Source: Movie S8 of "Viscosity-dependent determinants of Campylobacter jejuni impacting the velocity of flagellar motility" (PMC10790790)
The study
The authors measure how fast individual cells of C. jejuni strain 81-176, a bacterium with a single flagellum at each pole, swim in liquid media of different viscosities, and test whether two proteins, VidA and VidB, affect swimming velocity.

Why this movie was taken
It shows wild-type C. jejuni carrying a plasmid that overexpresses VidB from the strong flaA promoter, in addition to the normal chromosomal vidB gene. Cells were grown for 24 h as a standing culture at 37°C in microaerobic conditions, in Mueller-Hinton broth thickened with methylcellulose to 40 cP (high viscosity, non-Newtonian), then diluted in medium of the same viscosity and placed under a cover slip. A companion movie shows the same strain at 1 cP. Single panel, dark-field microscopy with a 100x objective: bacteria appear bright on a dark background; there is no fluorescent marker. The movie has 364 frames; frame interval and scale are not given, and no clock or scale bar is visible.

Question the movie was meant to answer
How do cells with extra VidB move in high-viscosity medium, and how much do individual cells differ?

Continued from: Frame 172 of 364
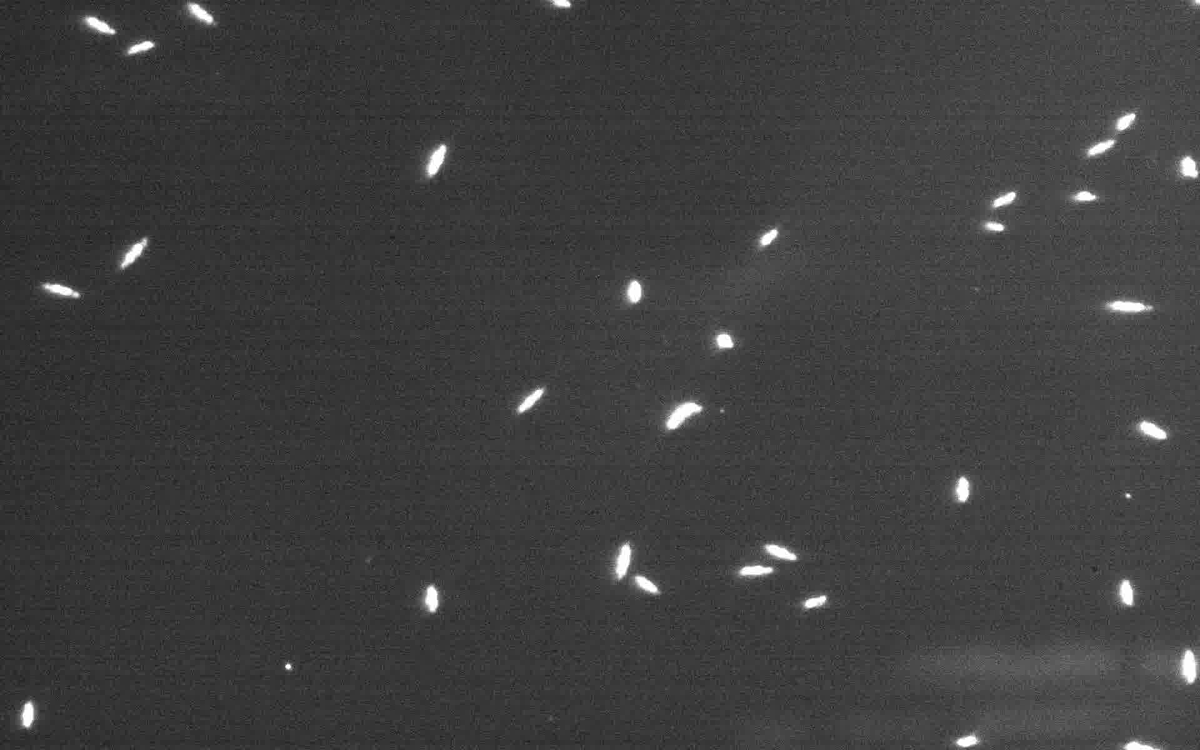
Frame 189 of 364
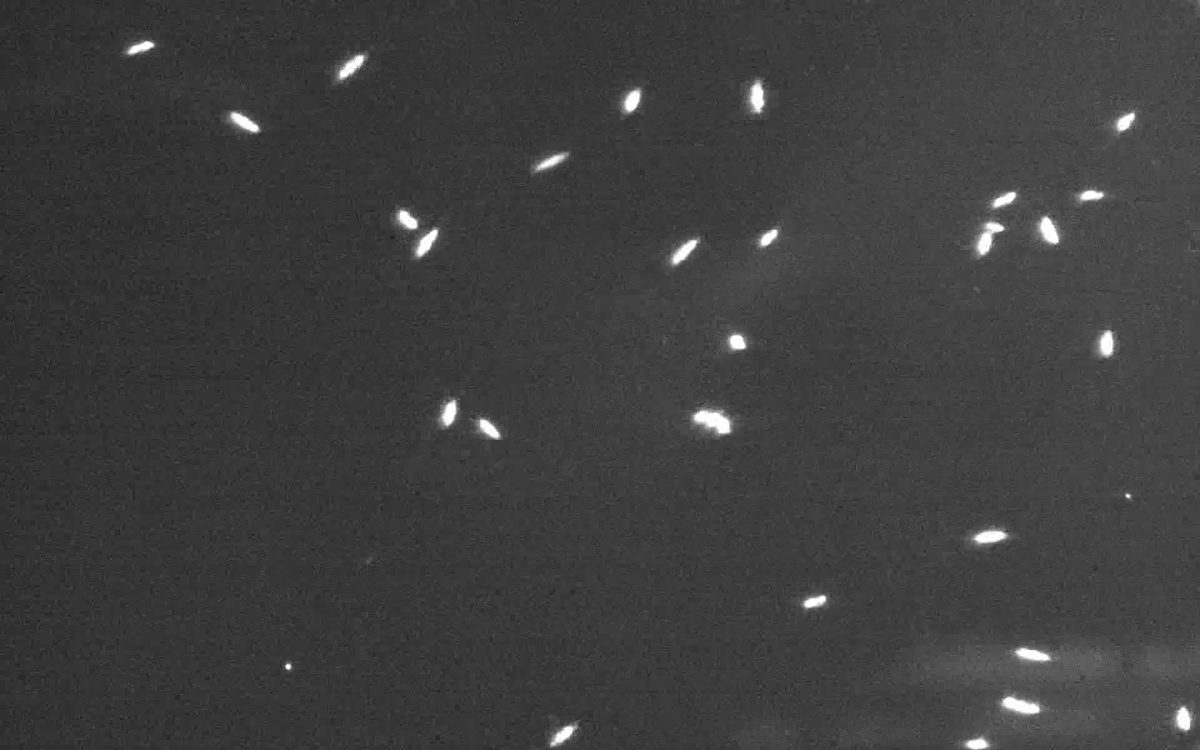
One *C. jejuni* cell switches its motors repeatedly: the broad rod well above and left of the large curved cell swims down, stalls around frames 183–185, then backs up along its own axis, its third turnaround since frame 156. No cell touches it as it turns, so a spontaneous switch fits. Near the right edge, the rod that had stopped backs away along its axis and speeds up while bending its course, so its stall was a reversal, not lasting adhesion. The slender rod that reversed earlier now runs straight and steadily.

Elsewhere pairs cross, including two that briefly form a V, and separate with little change. The fastest clear swimmer still covers about three times the distance of the slowest.

The curved cell swings about 50°, mostly late, with swimmers several body lengths away. It has now turned well past a full circle, always in one sense. Its middle traces a loop of about half a body length in radius, with its concave side facing inward and its long axis along the path, so weak thrust along a bent body probably steers it in a tight circle. Superimposed on this, it, the small cell above and two other non-swimmers creep the same way, which suggests a weak drift at about 6% of typical swimming speed, too slow to explain the spread among swimmers.

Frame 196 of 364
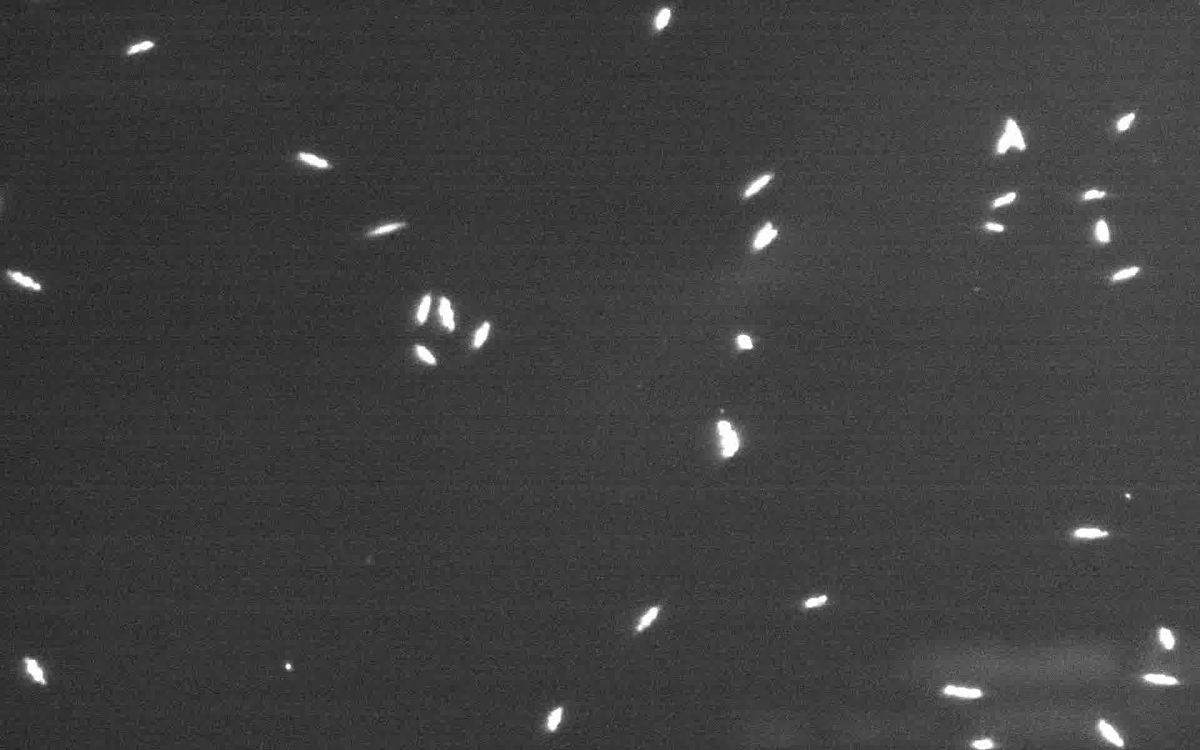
Close encounters can change how these *C. jejuni* cells swim without stopping their motors. The broad rod above and left of the large curved cell, still backing upward, meets a second rod coming down; they form a V around frame 190. The broad rod then turns back yet again, at about frame 191, and both swim down almost side by side. Their V narrows from about a right angle to near 35°. The turn comes as they touch, so contact may have triggered it, but this cell has already switched three times with nothing near it, so chance timing is possible. Contact or hydrodynamic coupling could also align the pair. A second pair just below crosses with much less turning, probably because those cells pass at different depths.

I see no other reversal. The fastest swimmer again covers about three times the distance of the slowest, so the variation persists with VidB dose still unmeasured.

The curved cell swings roughly 60° while shifting about half its length. No swimmer comes near and several fixed cells stay put, so a passing flow or uniform drift cannot easily explain this turn; its own flagella remain the likelier cause.

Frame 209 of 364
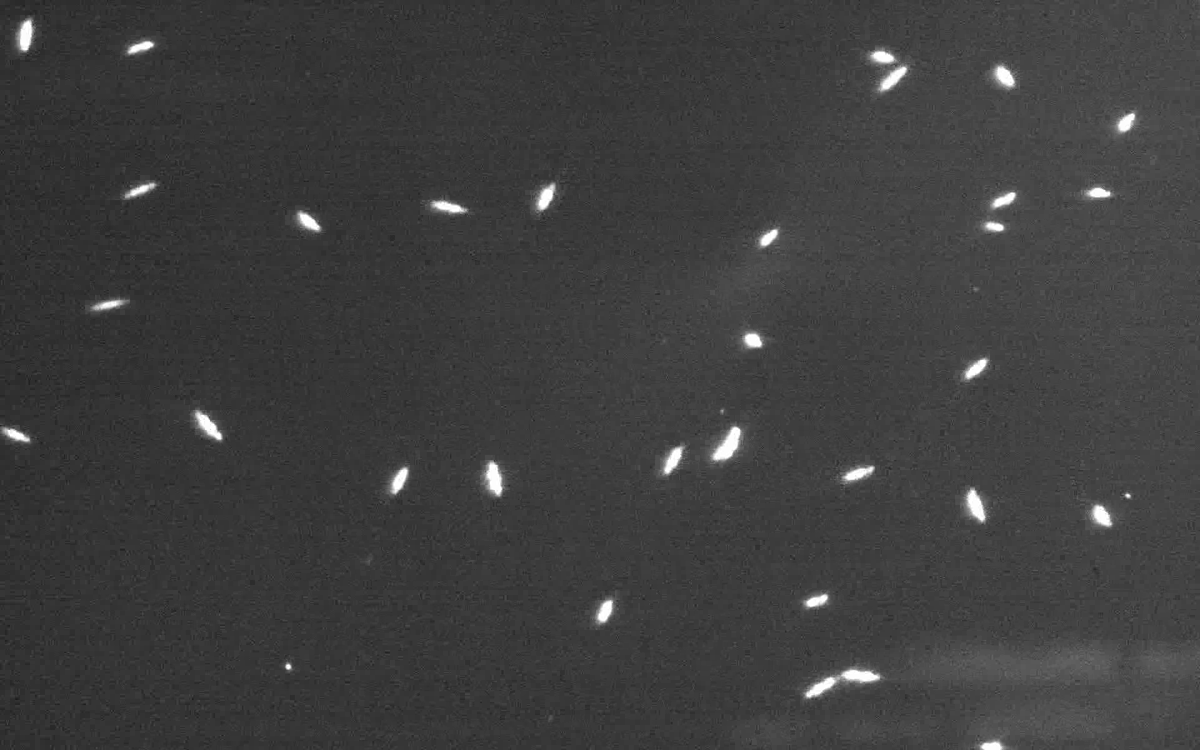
Persistent swimming dominates: I see no reversal among the *C. jejuni* cells I can follow, so their motors probably hold one pushing arrangement throughout. The two rods that swam off nearly side by side now diverge to about three body lengths apart. Their shared course was brief, so any contact or hydrodynamic coupling did not bind them together. Another rod crosses one of them and swims on unchanged.

Several cells steer while running. The rod below the large curved cell bends through roughly 30° without slowing and without touching another cell, so surface drag or uneven polymer could turn it. Near the right edge, another swimmer overlaps a fixed cell and emerges on a course 30–40° different, perhaps deflected by contact, while the fixed cell stays put.

The fastest swimmer still covers nearly three times the distance of the slowest clear swimmer.

The curved cell swings roughly 50° with little displacement. Turning starts before a swimmer comes alongside and continues as it passes, so its own flagella and local flow may both contribute.

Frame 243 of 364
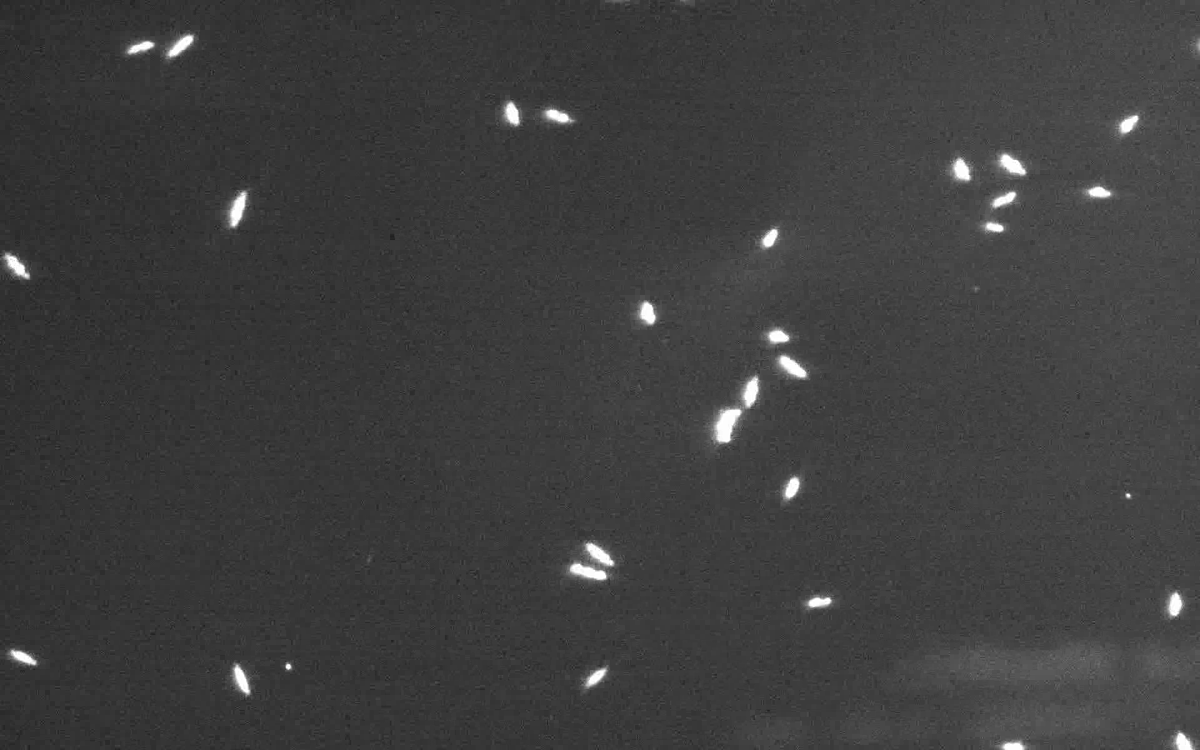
Two *C. jejuni* cells probably switch their motors, one of them twice. The long rod at far left swims toward the top, turns back soon after frame 220, then heads up again after about frame 231. Its pace is similar each way, and no cell touches it. Its axis swings only about 30°, so it backs up without flipping, although each restart takes a slightly new heading. A smaller rod below it reaches the edge of the field at about frame 241 and backs in again along its own axis.

Elsewhere, persistent running continues. Three rods meet below the curved cell and all emerge, the faster one overtaking. Another crossing pair leaves on more divergent courses, so encounters do not always align cells. The speed spread remains about threefold.

The curved cell swings nearly half a turn in the usual sense, with almost no net displacement. Most turning occurs with swimmers at least two lengths away, supporting its own flagella. Its lobed outline may mean two joined cells.

The small cell just above it creeps about one body length, and a distant non-swimmer near the lower edge creeps almost as far the same way. Such agreement fits weak drift of cells that have come loose better than thrust of their own; firmly stuck cells stay put.

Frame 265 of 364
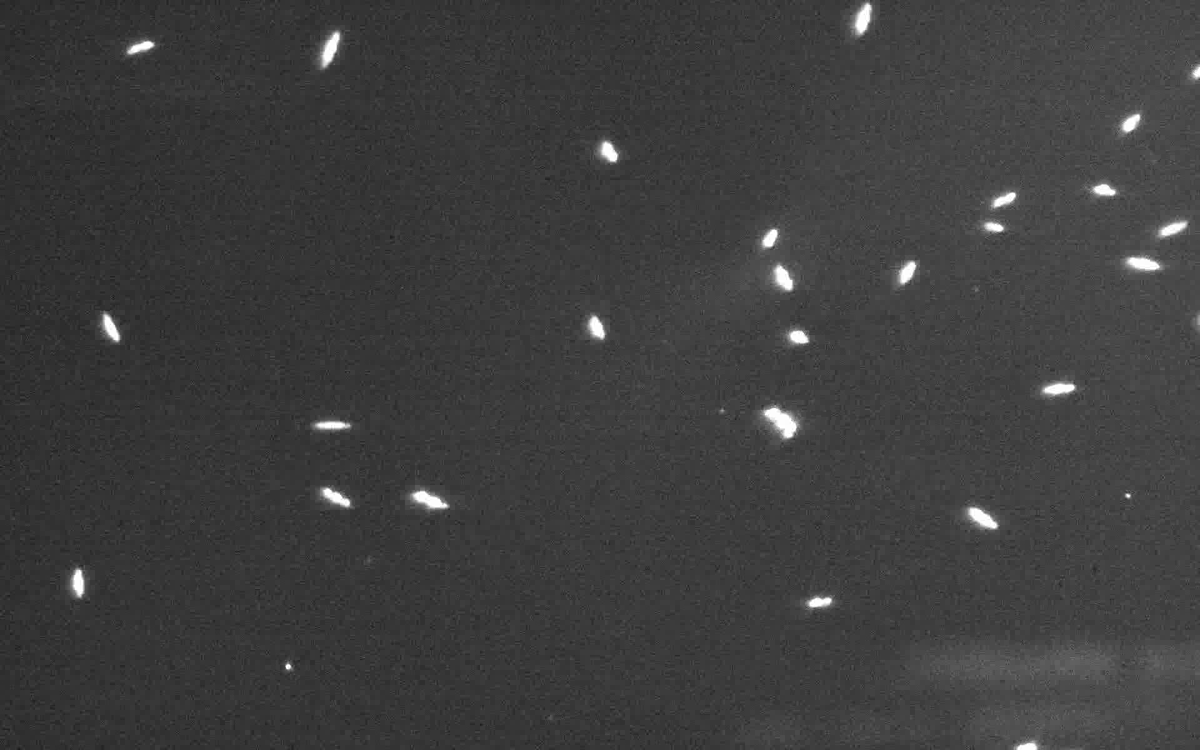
Repeated motor switching stands out in two *C. jejuni* cells. The long rod at upper left, the one that turned twice before, backs up soon after frame 250, then resumes its upward course around frame 258. No cell touches it, and its pace is similar both ways. The reverse run lasts only a little over half as long as its earlier one, so switching looks irregular and spontaneous.

The smaller rod that backed in from the left edge near frame 241 turns again at about frame 254. Its axis swings about 50° as it backs away, so this switch reorients it as well.

Most others run steadily, with the fastest covering about 2.5 times the distance of the slowest. One swimmer crosses a fixed cell and leaves on a course 20–30° steeper without slowing, perhaps deflected by contact.

The curved cell swings roughly 110° and now shifts more than a body length. The small cell above it creeps the same way but less than half as far. On this arc of its loop the curved cell's own circling points along the drift, so the two probably add.

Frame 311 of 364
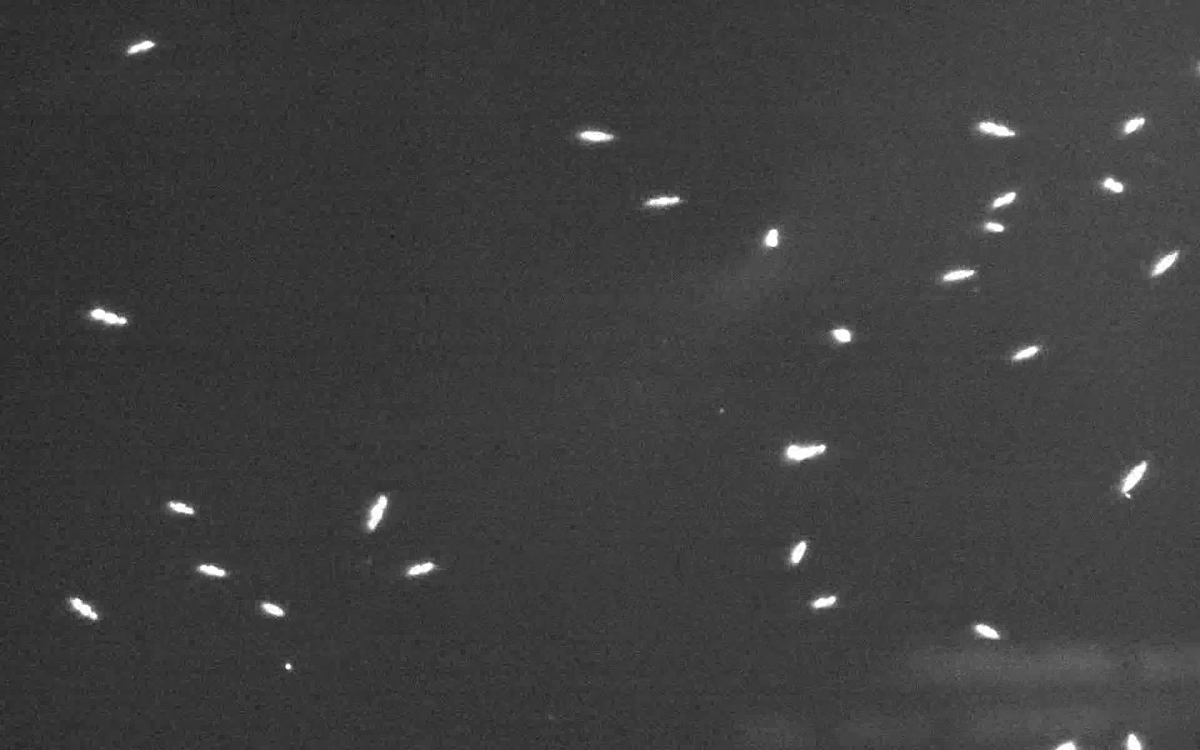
Two more *C. jejuni* cells probably switch their motors. A rod enters at the right, swims in below the two close-set fixed cells, turns back around frame 284 and retreats along nearly the same line without rotating its body. Both directions are about equally fast, and nothing touches it at the turn, again fitting spontaneous switching between poles. It later reaches the right edge and probably turns back again near frame 308 on a steeper axis. At lower left, another rod stops at about frame 307, backs up for two or three frames over about half a body length, and resumes its course.

Most others run steadily. Two rods starting a few body lengths apart at lower left differ about 2.2-fold, each holding its pace, so local crowding or uneven polymer is a poor explanation; motor output or VidB dose remain unresolved.

The curved cell swings roughly 130°, continuing late with no swimmer close. It shifts mainly early and diagonally, while the small cell above and the loose cell near the lower edge creep steadily sideways at nearly the same rate. Shared drift explains the two small cells; the curved cell departs from it because its own circling carries it around a loop.

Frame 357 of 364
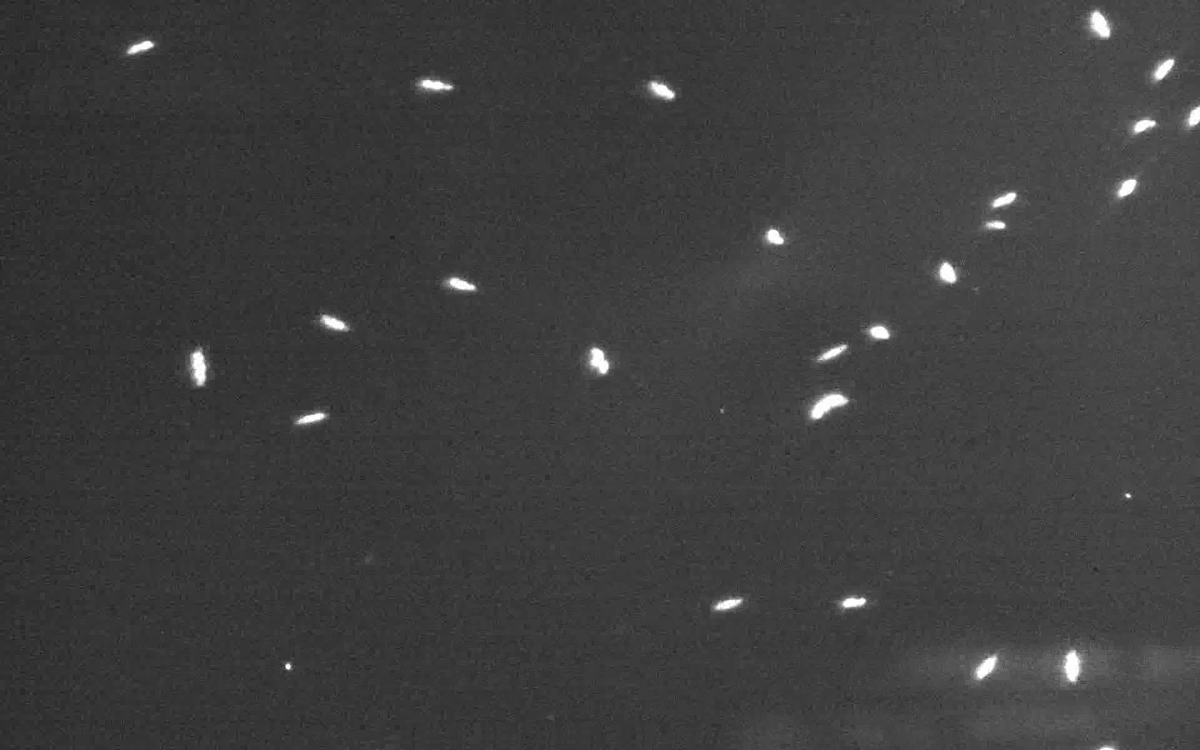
One *C. jejuni* cell now shuttles instead of running. The rod at lower left that had briefly backed up crosses a cluster of swimmers, then turns back and forth six times between about frames 321 and 348, each leg lasting only 4–8 frames, before leaving downward. It moves at similar speed both ways, and its axis swings from shallow to steep in steps, so repeated switching has reoriented it. Most turns happen with nothing touching it, which favours an unusually switch-prone motor over collisions. Another rod swims down past the two close-set fixed cells, stops near frame 351, swings its axis and backs up, soon after a faster rod passes it, so contact may have helped there.

Most other cells run on. Two leftward swimmers bend by 40° or more in the same sense without slowing, one while brushing past the large curved cell; surface drag could steer them, though other rods bend the opposite way. In the last eight frames the long rod at left travels about twice as far as the slowest clear swimmer, so the speed spread persists.

The curved cell turns roughly 150° in the same sense, continuing with no swimmer near, again favouring its own flagella. The small cell above it and two distant non-swimmers, one only recently loosened, creep the same way at similar rates, as weak drift of unattached cells would predict.

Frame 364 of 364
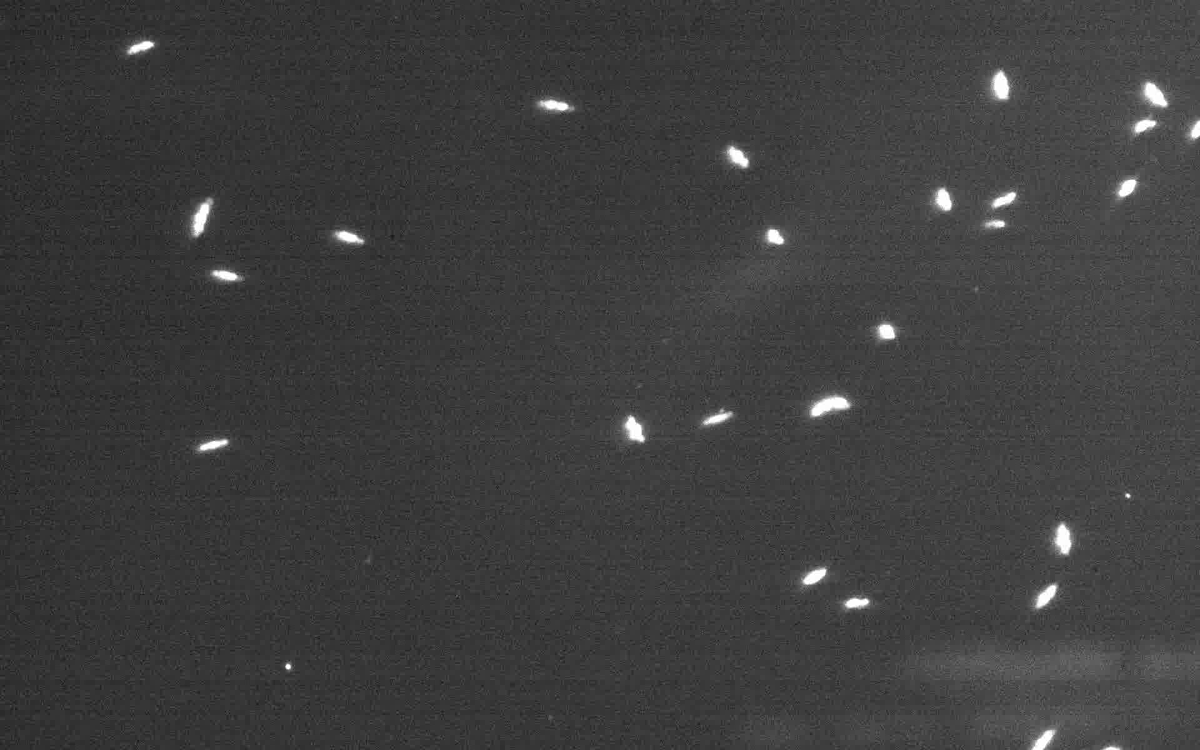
Motor switching can still produce sustained runs in this closing stretch. The *C. jejuni* cell that had stopped and backed up near the two close-set fixed cells now keeps swimming that way, slowly but steadily, which supports a switch over a contact-induced stall. Another rod pokes in at the lower edge and backs out within about four frames, at almost the spot where the shuttling rod had just left, so it may be that cell still switching.

Most others run steadily. The long rod at left is fastest, covering about twice the distance of the slowest swimmer. It loses about a quarter of its pace and tilts roughly 20° as another rod nears, perhaps through hydrodynamic coupling. Two rods on near-parallel courses match in speed, unlike earlier mismatched neighbours.

The curved cell turns about 15–20° almost in place, continuing as its neighbour leaves.

Across the movie, VidB-overexpressing cells swim well at 40 cP, commonly with two- to threefold speed differences, and a minority switch direction repeatedly. Without a plasmid-free control or a measure of VidB per cell, this movie cannot show that VidB causes any of this.

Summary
Each *C. jejuni* cell carries a rotary motor at both poles. From other work, the leading filament wraps around the body while the trailing one pushes, and a reversal swaps these roles (PMC7332011). The filaments are not resolved here.

From the first tracked interval (by frame 47) to the end, most cells swam steadily and nearly straight along their long axes, so their motors gave useful thrust at 40 cP. Nearly threefold differences in speed were present from the start. Reversals began by frame 12 and recurred to the end, with a burst at frames 141–191: about sixteen tracked rods turned back, roughly ten of them more than once. Most backed up without flipping, often with nothing touching them. One rod turned four times between frames 221 and 258, and another eight times between frames 307 and 348. Crossing cells usually separated and swam on.

A large curved cell turned about three and a half times in one sense but never ran. A few non-swimmers stayed stuck throughout, including one at upper left and a close-set pair at upper right. Others came loose at different times, one around frames 45–54 as swimmers brushed past, and then crept the same way, in a weak drift at about 6% of typical swimming speed.

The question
The movie answers this partly. It clearly shows that cells with extra VidB swim actively in high-viscosity medium, mostly in long straight runs (frames 47, 116, 196), while a minority reverse, some repeatedly (frames 156–191, 221–258, 307–348). Most swimmers fall within about a twofold range of speed and the extremes differ about threefold (frames 47, 109, 169); some cells do not swim. Neighbours differ while each holds its pace, so variation between cells is more likely than a broad viscosity gradient. Slow net progress can also come from switching, not weak thrust (frame 169), and the drift is too slow to explain the spread.

It cannot show that VidB changes speed or causes the spread: there is no control strain in view and no VidB measure per cell. Without scale or frame interval, speeds are only relative, and movement in depth is missed.

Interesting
1. Most reversing rods swam back at roughly their earlier pace (frames 141, 221, 342), although one returned at about half (frame 156). Either pole may push equally well under load. I am confident of the reversals, less of the symmetry. A few cells switched far more often than their neighbours, which suggests that switching rate, like speed, varies between cells. Label the filaments, image fast, and compare speeds and run lengths before and after each switch, with and without VidB or the chemotaxis regulator CheY.

2. The large curved cell probably swims in a tight circle carried along by the drift: its middle loops with a radius of about half a body length, once per body rotation, always in one sense, with its concave side inward. Weak thrust along a bent body, perhaps two joined cells, could do this; shear alone fits less well. Confidence is moderate. Label membranes and flagella, and compare with paralysed *motA* mutants.

3. Crossing swimmers sometimes align, and one rod reversed as another touched it (frame 191), but most crossings change little (frame 243). Hydrodynamic coupling or contact at the same depth could explain this. Confidence is low, because that rod also reversed with nothing near it. Track many encounters in three dimensions, with and without methylcellulose.

